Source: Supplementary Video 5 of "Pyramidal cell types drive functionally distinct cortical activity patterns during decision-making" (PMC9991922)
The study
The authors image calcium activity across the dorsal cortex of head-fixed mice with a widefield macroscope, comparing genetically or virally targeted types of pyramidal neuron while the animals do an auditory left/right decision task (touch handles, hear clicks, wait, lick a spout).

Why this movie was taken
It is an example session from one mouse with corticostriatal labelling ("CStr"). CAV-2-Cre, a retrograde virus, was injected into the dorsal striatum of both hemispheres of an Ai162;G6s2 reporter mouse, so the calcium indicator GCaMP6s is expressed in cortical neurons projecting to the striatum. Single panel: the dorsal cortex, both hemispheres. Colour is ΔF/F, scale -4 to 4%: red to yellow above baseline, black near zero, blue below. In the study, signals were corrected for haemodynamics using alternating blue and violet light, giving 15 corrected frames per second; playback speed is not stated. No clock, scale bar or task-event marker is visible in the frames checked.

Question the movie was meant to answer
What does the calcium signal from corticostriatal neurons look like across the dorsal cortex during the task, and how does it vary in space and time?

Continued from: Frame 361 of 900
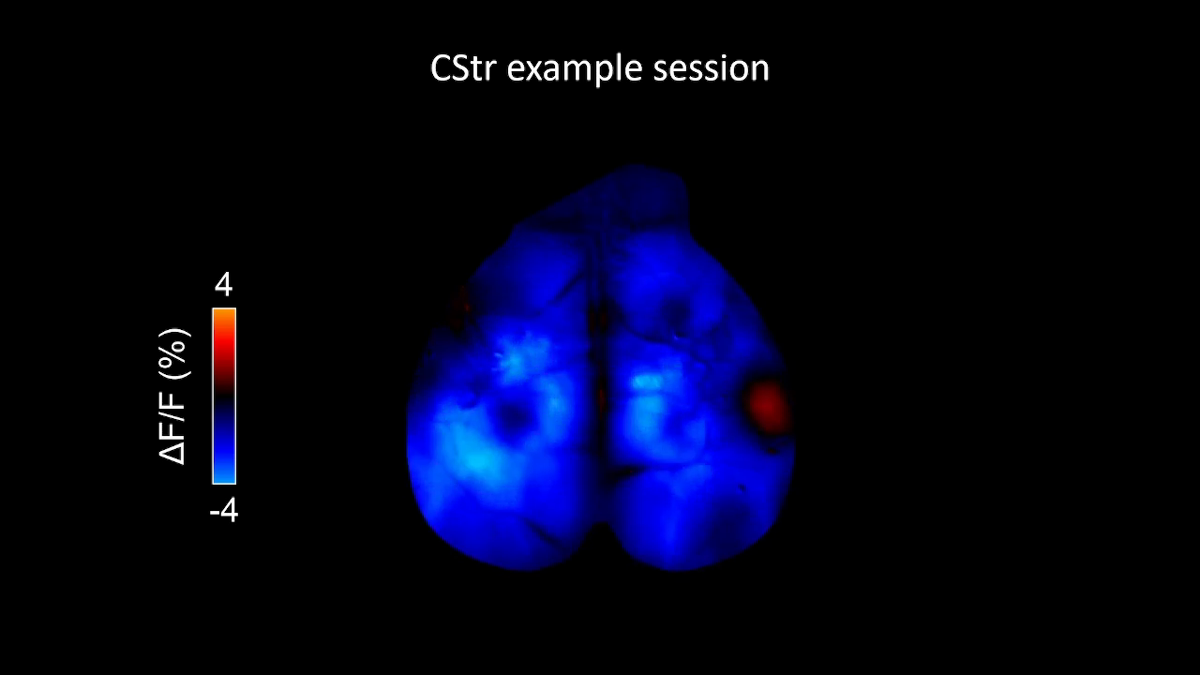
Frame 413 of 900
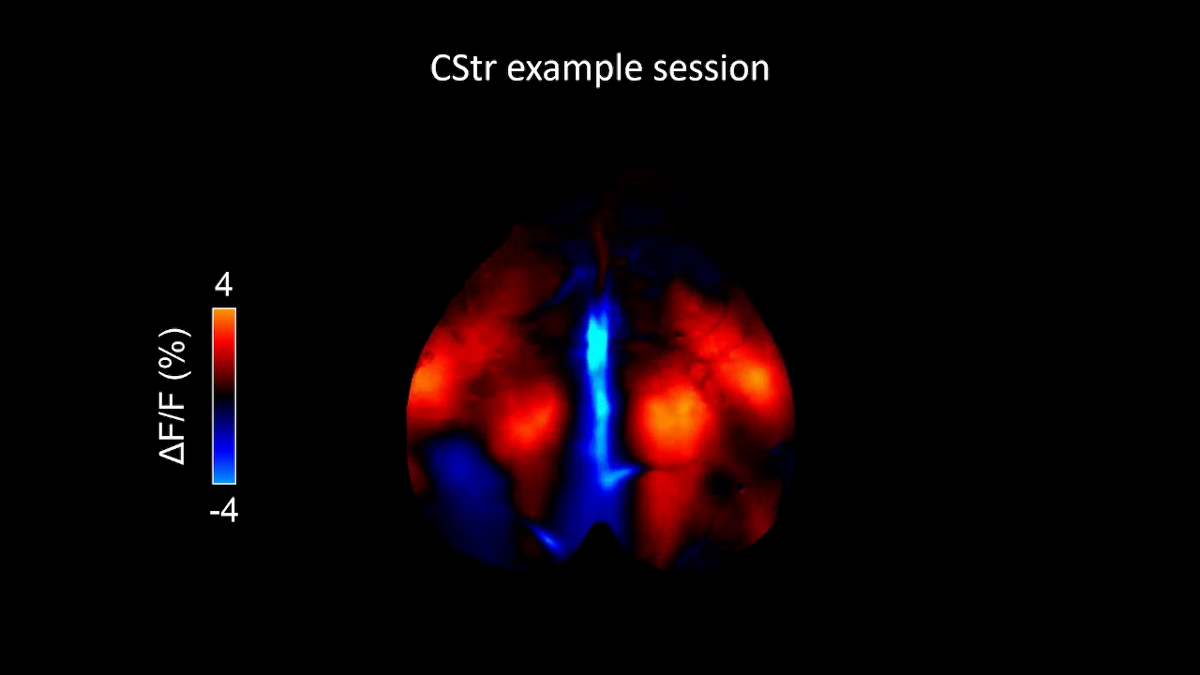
Corticostriatal output leaves its long low in a brief, nearly cortex-wide burst that then narrows to paired sensorimotor areas. Until frame 387 the low holds: the right, probably auditory, focus persists, while a left anterolateral response appears at 370 and then shrinks. Right visual and medial cortex sink further to about 393. Frontal, lateral and limb-related cortex then climb together from 395. Parasagittal cortex crosses baseline later only because it starts lower; it rises at least as fast. By 405 paired parasagittal (limb or trunk) and lateral somatosensory populations exceed the display range. In another task, widefield activity spreads over both hemispheres before movement [PMC8324299], so movement onset such as a bilateral grasp or postural shift, plus arousal, would fit, but no behaviour is marked.

By 413 frontal activity has mostly gone, while both sensorimotor pairs remain. Left visual cortex stays below baseline throughout, so the drive is not uniform. The right lateral peak now lies ahead of the auditory focus, probably in face or whisker cortex.

The sinus and its branches flare from 395 and reverse by 409, so blood or motion signals probably inflate part of the shared swing.

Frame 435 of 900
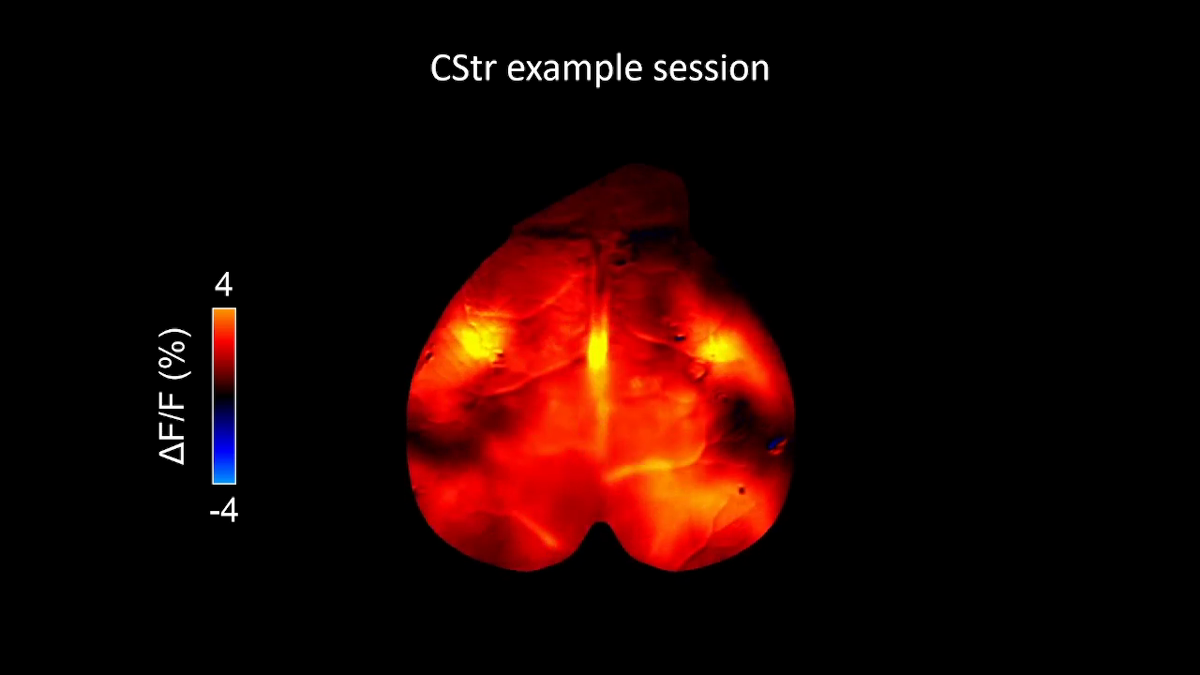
Corticostriatal output first loses the sensorimotor burst, then climbs into a second, broader activation led by paired anterolateral populations. Between frames 413 and 420 frontal cortex falls below baseline and the left limb site vanishes, while its right partner and right lateral cortex only weaken, so the burst ends asymmetrically. From 424 most areas rise together, including left visual cortex, which had stayed suppressed through the first burst. By 435 the anterolateral pair, probably mouth or face sensorimotor cortex, exceeds the display range and right visual cortex is strong, yet lateral bands behind the pair stay near baseline on both sides. The anterolateral sites were also strong in the first burst; what changes is the balance, as limb-related cortex reaches only about 2% on the left and 3.5% on the right instead of about 5%. Mouth movement such as licking, with less limb movement and some arousal, would fit, but no behaviour is marked.

The sinus turns positive by 421, before most cortex, and its veins stand out. Even the area in front of cortex, probably olfactory bulb, brightens, so blood or motion signals probably inflate the shared rise. Still, parietal and anterolateral cortex keep climbing as the posterior sinus eases after 433, and the focal pair does not follow vessels, supporting a neuronal component.

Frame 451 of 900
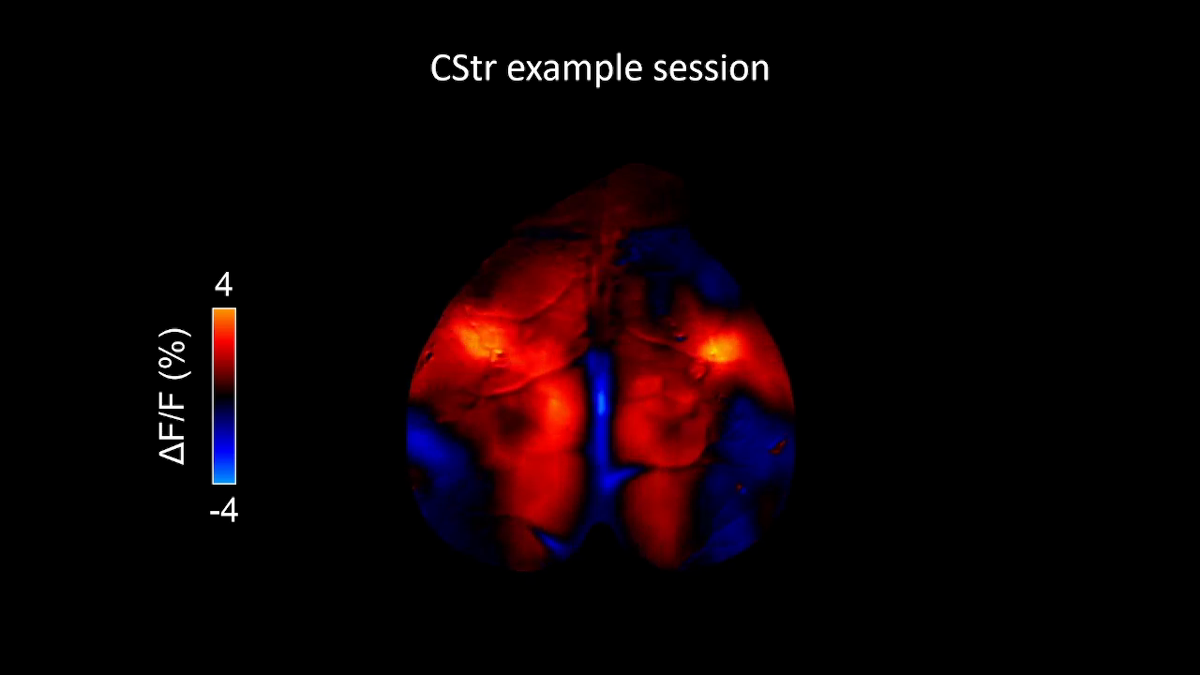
Corticostriatal output holds a plateau, then loses its shared component, leaving paired orofacial and medial populations active. The anterolateral pair stays beyond the display range until about frame 449 and remains strongest at 451. This sustained focus would fit repeated mouth movement such as licking more than a single brief touch, though no licks are marked.

Visual cortex declines first, from about 435, and on the right leaves a medial strip by 445, while paired parasagittal populations, probably trunk or parietal, strengthen slightly until about 441. A broader fall then runs steadily from about 443 rather than in one step; lateral and posterolateral cortex on both sides and right anterolateral frontal cortex are below baseline by 451, while left frontal cortex only weakens. A shared drive, perhaps arousal, probably wanes while local inputs persist.

The sinus fades from about 437 and is negative by 445–447, while neighbouring cortex stays positive. Delayed blood changes could explain that, and the mismatch strengthens the case that the paired cortical signals are neuronal.

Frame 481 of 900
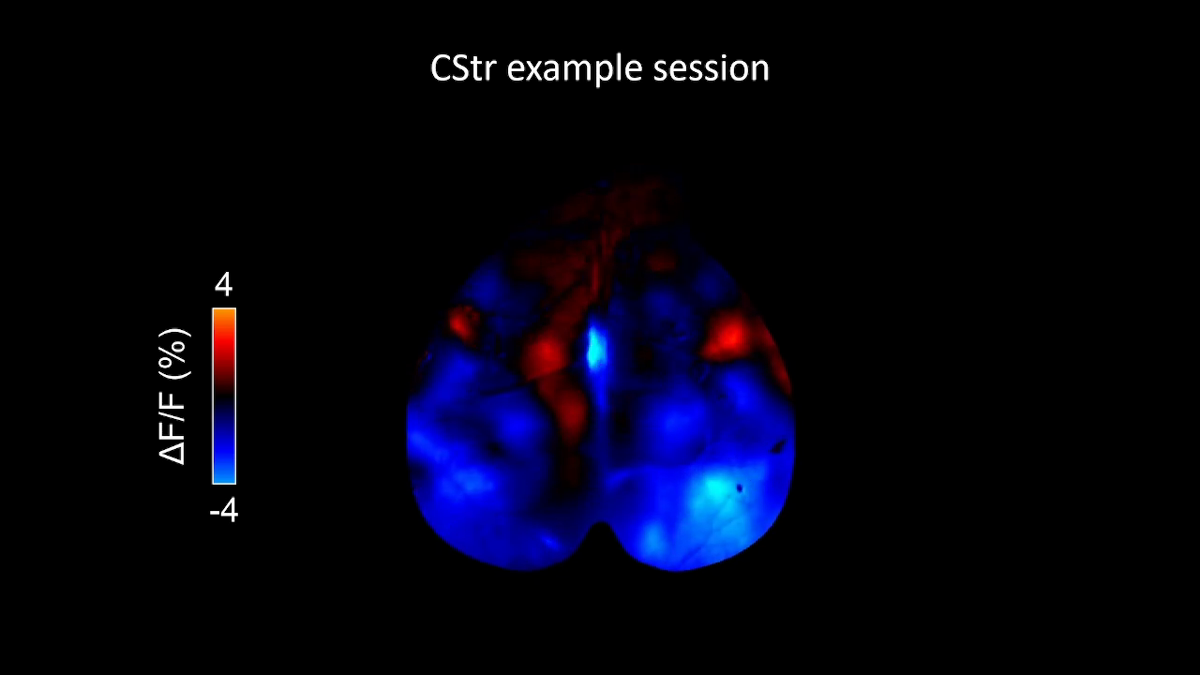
Corticostriatal output retreats in stages from the shared plateau, leaving paired orofacial sites and a left-weighted medial band. Right posterior medial cortex drops fastest, mostly by frame 456, while the left medial band survives. Limb-related parasagittal areas sink below baseline on both sides by 461 as orofacial activity continues, which would fit mouth movement outlasting limb input, though no behaviour is marked. The left medial population, previously called trunk or parietal, now looks more like part of a continuous M2-to-retrosplenial band.

Medial and left frontal cortex partly rebound by 471, then collapse by 481. The sinus eases and darkens in step, so blood or motion signals may contribute. Yet right visual cortex sinks steadily through this rebound, beyond the display range by 481, so areas are not simply sharing one drive. Its large swings both ways recall frames 53 and 170 and probably reflect changing visual or state-dependent input.

By 481 the left orofacial site has shrunk to a small focus while the right stays stronger, so any licking-related drive may be waning unevenly.

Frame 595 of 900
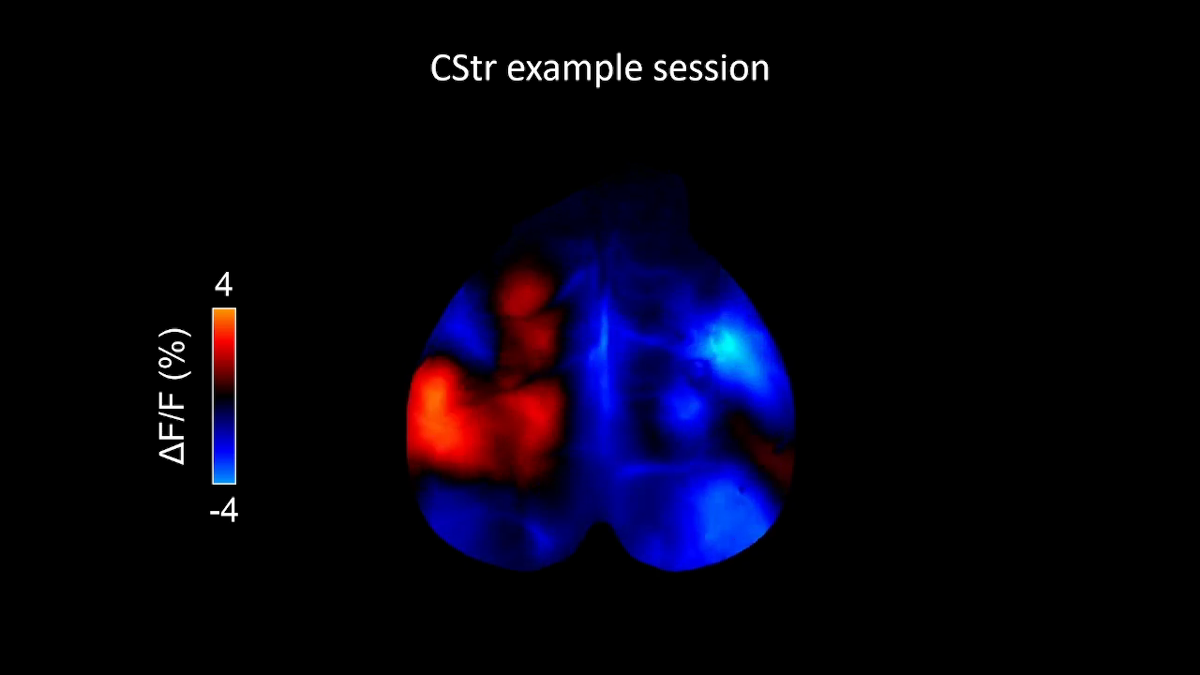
Corticostriatal output ends one stretch in a frontal-orofacial state and is next seen changing in a strongly left-sided lateral, parietal and frontal one. Medial frontal cortex rises on both sides by frame 491, more on the left, while the right orofacial site holds and right visual cortex lies beyond the display range. The pattern since about 441 closely follows that of frames 27–75, which supports a recurring trial phase, perhaps response and licking.

From about 491 to 559 every area again changes in a straight line, probably another filled gap, so the loss of orofacial output and the fall of the right orofacial region beyond the display range go unseen.

From 561 a left lateral population, probably auditory, and a left parietal site rise together into a continuous band by 573, joined by a thin left M2 strip. They ebb by 585 as the right hemisphere reaches its low, then rebuild by 595 with a left anterolateral frontal focus and a weak right lateral counterpart. Left lateral and frontal cortex were also active after the first gap, which fits a repeated early-trial state, though the parietal partner is new. Right-lateralised clicks feeding action planning would fit, as would right-sided whisker or body movement. The left medial band's retrosplenial end drops out before its frontal end, so it was probably separable populations.

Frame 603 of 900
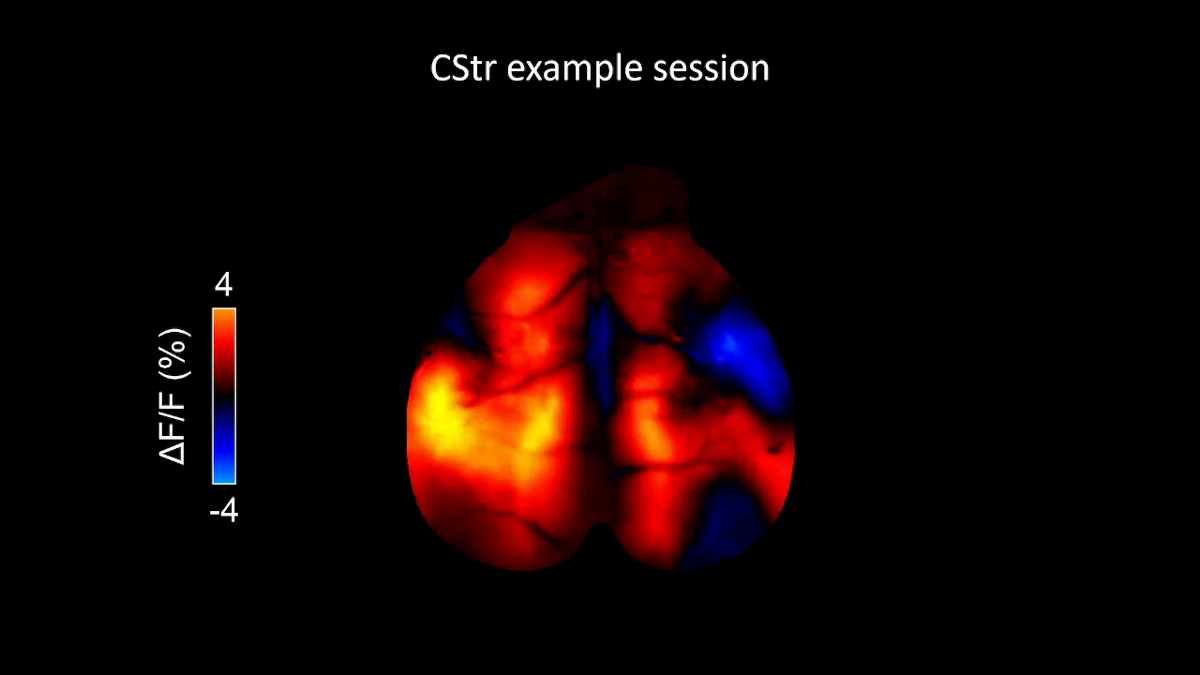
A shared excitatory drive, perhaps movement onset or rising arousal, probably adds to the left-sided pattern and lifts corticostriatal output across nearly the whole dorsal cortex. The regional ranking largely survives: left lateral and parietal populations climb past the display range, while right orofacial and visual cortex become less negative but stay below baseline. Uniform activation from a common starting point would not leave these gaps.

A right parasagittal parietal population emerges by frame 597, mirroring the left parietal peak. It curves around a still-low limb-related site, then joins the strengthening right lateral focus by 601. Parietal engagement is therefore bilateral though stronger on the left, so one-sided sensory input alone explains this state less well. Distinct left lateral and parietal peaks show that their earlier continuous band was probably overlap, not one population.

The rise is steady, about 0.3% per frame averaged over cortex, and reaches the probable olfactory bulb more weakly, so blood or motion signals may contribute. The sinus and veins lag behind cortex, however, which supports a substantial neuronal component.

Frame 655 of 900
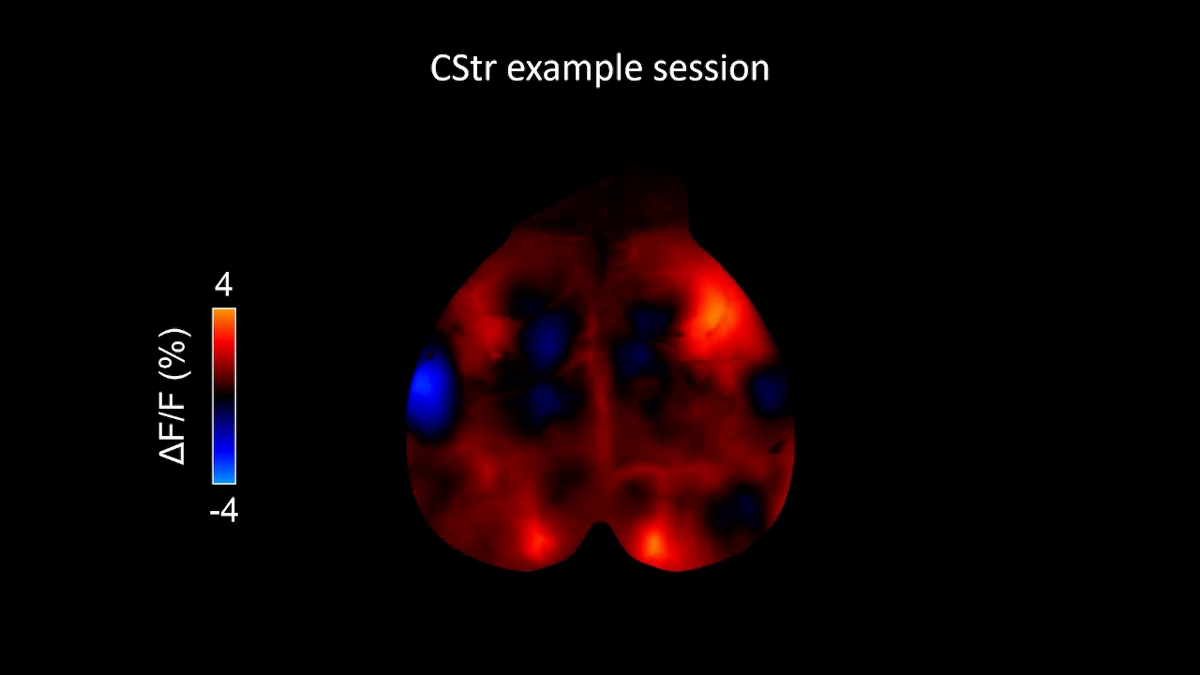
Corticostriatal output peaks as a near-cortex-wide activation, then drains away while a right orofacial population takes the lead. By frame 612 parietal cortex on both sides and right posteromedial cortex exceed the display range, and right visual cortex crosses baseline; this plateau holds through 620. The left lateral population drops out early, falling below baseline at its edge by 629 and deepening afterward, so the left peak shifts backward toward parietal-visual cortex. Any auditory or whisker drive has therefore probably ended before the parietal response.

Right anterolateral cortex rises from below baseline to a focus by 638, with a weak left partner, while parasagittal limb and motor areas sink below baseline by 655. Orofacial activity outlasting a shared rise recalls frames 435–481 and would fit licking, though none is marked. Paired posteromedial foci, probably medial visual cortex, also persist.

The fall is gradual, then steeper after 646. The sinus turns positive as cortex fades, probably a delayed blood signal.

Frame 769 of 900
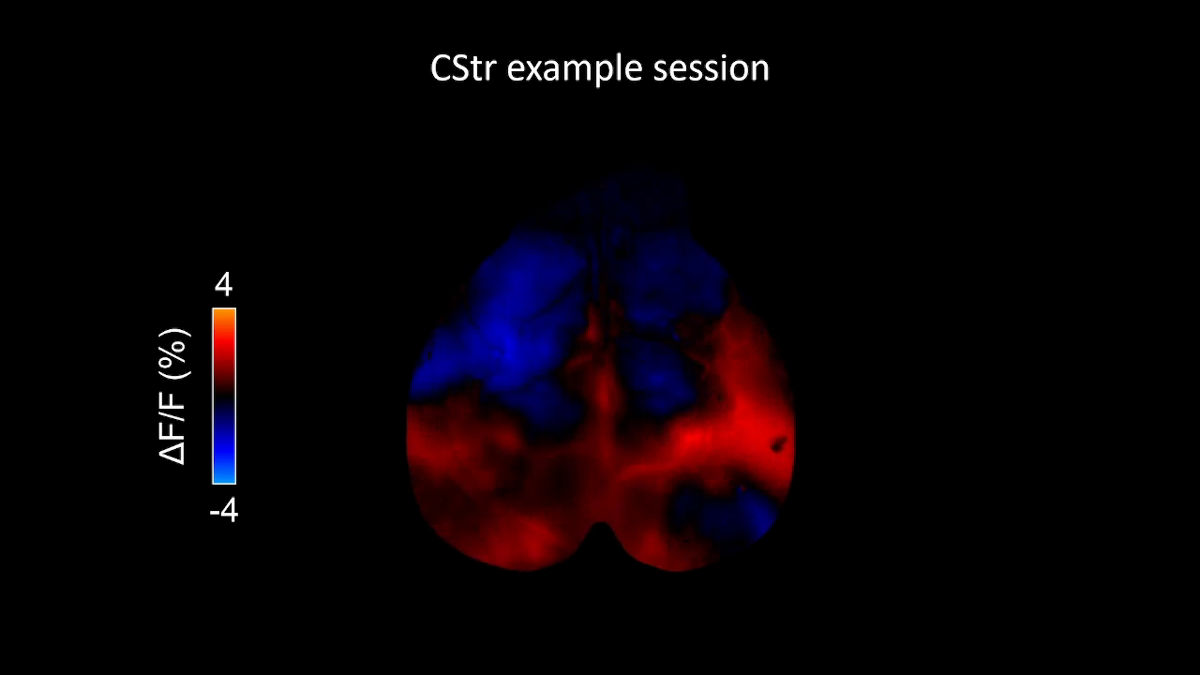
Corticostriatal output becomes split between active lateral sensorimotor cortex and a medial-visual low, then shifts toward posterior-lateral cortex. The orofacial pair strengthens bilaterally by frame 674, with the right beyond the display range, so the left is no longer just a weak partner; this would fit licking, though none is marked. By 693 parietal, medial and visual cortex fall below baseline while the pair persists, so loss of a shared drive alone cannot explain the pattern.

Lateral activity then dips on both sides around 701 and rebounds by 721 in a second response. Its left peak lies further back, probably in limb or whisker somatosensory cortex, reaching about 4%; right activity broadens similarly and limb-related sites turn positive, while visual cortex stays low. The dip between them suggests two recruitments, perhaps mouth movement followed by limb or whisker movement, rather than one spreading response.

Visual and medial cortex recover from 731 as sensorimotor activity fades, the left frontal side first. By 769 frontal and limb-related cortex are below baseline on both sides, leaving a right posterior-lateral band, probably auditory and parietal. The positive sinus and its branch are probably vascular.

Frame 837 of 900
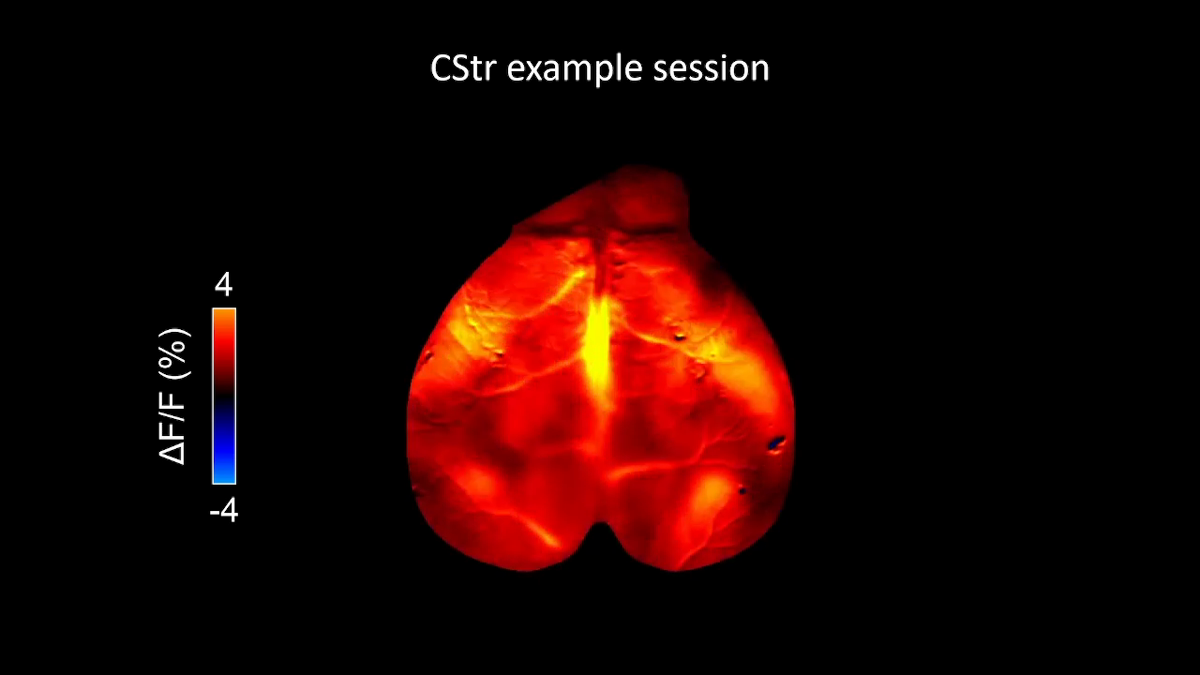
Corticostriatal output narrows to paired lateral populations, gains a frontal partner, then gives way to a nearly cortex-wide surge. Posterior cortex, still weakly positive on the left at frame 769, falls below baseline on both sides by 792, with right visual cortex lowest. Probable auditory sites persist on both sides, stronger on the right, and anterolateral frontal cortex rises on the left by 792 and the right by 803 before fading. This recalls the pattern at frame 151, but is more bilateral, so strictly one-sided drive fits less well.

Parasagittal limb or trunk cortex deepens by 814, while visual cortex begins recovering by 826. The surge between 826 and 837 then peaks in paired lateral somatosensory and visual populations. The lateral pair resembles frame 404, but limb-related cortex is weaker and visual cortex stronger; movement onset with arousal would fit, though none is marked.

The sinus exceeds even these cortical peaks, veins stand out and vessel edges appear embossed, so brain motion and blood signals probably inflate the shared rise; the focal pairs remain better evidence for spiking.

